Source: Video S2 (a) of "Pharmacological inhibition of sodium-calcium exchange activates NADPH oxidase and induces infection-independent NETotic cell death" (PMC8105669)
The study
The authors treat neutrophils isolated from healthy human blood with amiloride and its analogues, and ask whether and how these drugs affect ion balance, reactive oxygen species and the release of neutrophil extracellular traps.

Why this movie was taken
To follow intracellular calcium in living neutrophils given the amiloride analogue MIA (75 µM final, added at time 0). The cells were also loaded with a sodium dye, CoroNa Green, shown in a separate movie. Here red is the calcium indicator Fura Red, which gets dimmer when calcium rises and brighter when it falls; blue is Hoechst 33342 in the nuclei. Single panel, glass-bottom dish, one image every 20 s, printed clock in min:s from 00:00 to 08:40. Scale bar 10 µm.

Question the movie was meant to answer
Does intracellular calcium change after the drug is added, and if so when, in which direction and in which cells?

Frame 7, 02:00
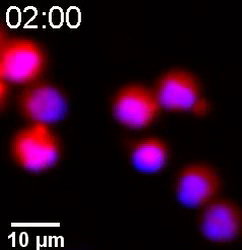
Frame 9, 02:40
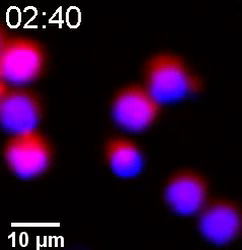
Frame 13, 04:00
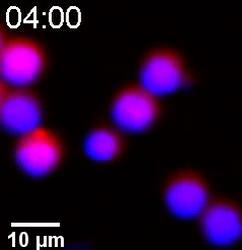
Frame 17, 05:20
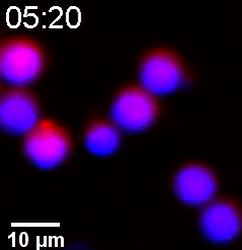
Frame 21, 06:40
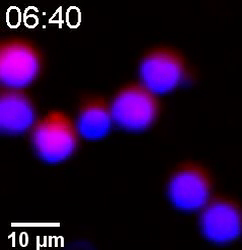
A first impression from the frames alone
A shared, slow, unrecovered Fura Red fall starts with the drug-like signal but outlasts its rise. Seen: Fura Red is flat for 100 s, starts to fall between 02:00 and 02:40 as the Hoechst channel rises, and keeps falling to about two thirds in most cells, although the drug-like signal nearly plateaus after 03:20. Earlier notes report that CoroNa also falls in these cells. Inference: rising calcium with falling sodium would fit sodium-calcium exchange running in reverse, or reduced sodium entry. A shared cause such as dye export, acidification after sodium-proton exchange is blocked, or quenching could lower both dyes without any calcium change. The plateau argues against quenching as the whole cause, although saturation weakens that argument.

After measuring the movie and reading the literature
Calcium dye dims after MIA, as already published
About two minutes after the drug MIA is added, the calcium dye in all eight measured neutrophils starts a lasting dimming, to a median of about two thirds of its starting brightness; the paper already plots this and reads it as rising calcium, but shows no control for loss of dye.

The decisive controls for meaning, a Fura Red ratio, calcium-free medium or a calcium-insensitive dye, are absent from these files, so the movie alone cannot prove that calcium rises.

The dimming itself is real. In 8 of 8 measured MIA cells Fura Red ends at 0.39-0.77 of its start (median 0.67), below all 10 vehicle cells (0.85-0.98), and none recovers. Field red is steady for 100 s and bends down from 02:00, while most of the blue rise falls between 02:00 and 03:20. All eight cells go on falling after 200 s, though more slowly late on. Two limits apply: two cells start clipped by the display, and individual onsets spread over about 120-300 s.

EIPA repeats it in 7 of 8 usable cells. Ionomycin dims the same channel in every tracked cell to about half, so the display does respond in the direction expected for calcium. In separate population assays Fluo-4, which brightens with calcium, rises with EIPA and MIA at 5 min while pH does not change. I infer that a calcium rise is the likeliest cause of the early fall.

The slow tail is less certain. The published trace is single-intensity. Fluo-4 with MIA is far below ionomycin and lower at 15 than at 5 min, yet the published Fura Red fall reaches about 0.45. Dye loss may add to it. A single shared leak rate fits poorly in EIPA, where 4 of 5 unruptured cells hold Fura Red while CoroNa drops by 0.27-0.42; but the fifth does not, a box around two of these cells keeps losing red, and no MIA cell is level. I therefore do not claim that the dyes are separated in general. Drug quenching is unlikely because EIPA absorbs near 340-400 nm, but the blue plateau is partly clipped and is weak evidence.

On mechanism, the signs fit reverse exchange and also reduced sodium entry. The paper reports that SEA0400 had no effect and chose forward-mode block. The movie does not test either.

The source paper already contains the finding: text 3.3 and Fig. 3c,d show the lag, the sustained fall of both dyes with MIA and EIPA, and the vehicle control. What is left is a caution about dye loss, and the note that the 9-min merged panels of Fig. 3b look exchanged between rows. If the two excitations in Methods were both recorded, their ratio would be the simplest next test.

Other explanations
1. Dye leakage or export, about 30% as main cause of the tail, 15% of the whole fall. For: both dyes fall without recovery in 8 of 8 MIA cells; CoroNa leakage is reported in other cells (PMC5045488); in the EIPA cells the two dyes' end values correlate (rho 0.83, n=8), although this includes rupturing cells. Against a single shared leak rate: in 4 of 5 unruptured EIPA cells vehicle-corrected Fura Red changes by only -0.04 to +0.02 from 200 to 440 s while CoroNa loses 0.27-0.42. The fifth, k, loses 0.15 of Fura Red, and the whole-box red of pair k,l keeps falling (0.83 to about 0.74). Different leak rates remain possible. Abrupt loss of both dyes occurs in 3 of 8 EIPA cells (a, e, g) and 0 of 8 MIA cells.
2. Quenching or inner filter by drug, about 10%. For: steepest red loss at 02:00-03:00 with the blue rise. Against: red falls on after blue flattens in 8 of 8 cells, but blue is clipped in nuclei, so the plateau is a weak test. EIPA is excited at 340-400 nm (PMC7118118); that the movie shows the 559 nm channel is inference from the ionomycin response.
3. Acidification, under 5%: pHrodo flat at 5 min, population only.
4. Reverse exchange, about 10%: signs fit; SEA0400 did not lower Fluo-4 or cell death according to the text.
5. Bleaching and cell rounding: vehicle loss is about 0.10 (10 cells); rounding may add to the early step and was not separated.

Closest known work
Nearest: PMC8105669 (source, opened): same drug, dyes and sustained fall in both. Left as new: only a caution about dye loss and a small per-cell comparison of the two dyes.
PMC13111594 (opened at passages): reverse NCX1 raises neutrophil calcium and NETs after cigarette smoke; ratiometric Fura-2 and a sodium dye, no amiloride analogue passage found.
PMC7506047 (opened at passages): mouse neutrophils; KB-R7943 abolishes the stimulated sodium rise, fitting forward exchange; different drug.
PMC5045488 (opened at passages): CoroNa signal lost with time, attributed to leakage; prostate cancer cells.
PMC7118118 (opened at passages): EIPA and HMA fluoresce blue and accumulate in cells; no calcium dye.
PMC4383592 (opened at passages): Fura Red ratio in human leukocytes and why a ratio is preferred.

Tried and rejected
Watershed tracking merged touching cells; replaced by disk tracking. EIPA cell h slipped onto empty space and was excluded; ionomycin track b jumped onto d. My earlier statement that Fura Red was level in five unruptured EIPA cells was a median; the count is 4 of 5. The dyes' end values do not correlate in MIA (rho 0.21, p 0.61, n=8), and the end difference between dyes in MIA is not significant (Wilcoxon p 0.20, n=8; cell F is reversed). Searches found no independent report of MIA or EIPA with Fura Red in neutrophils.

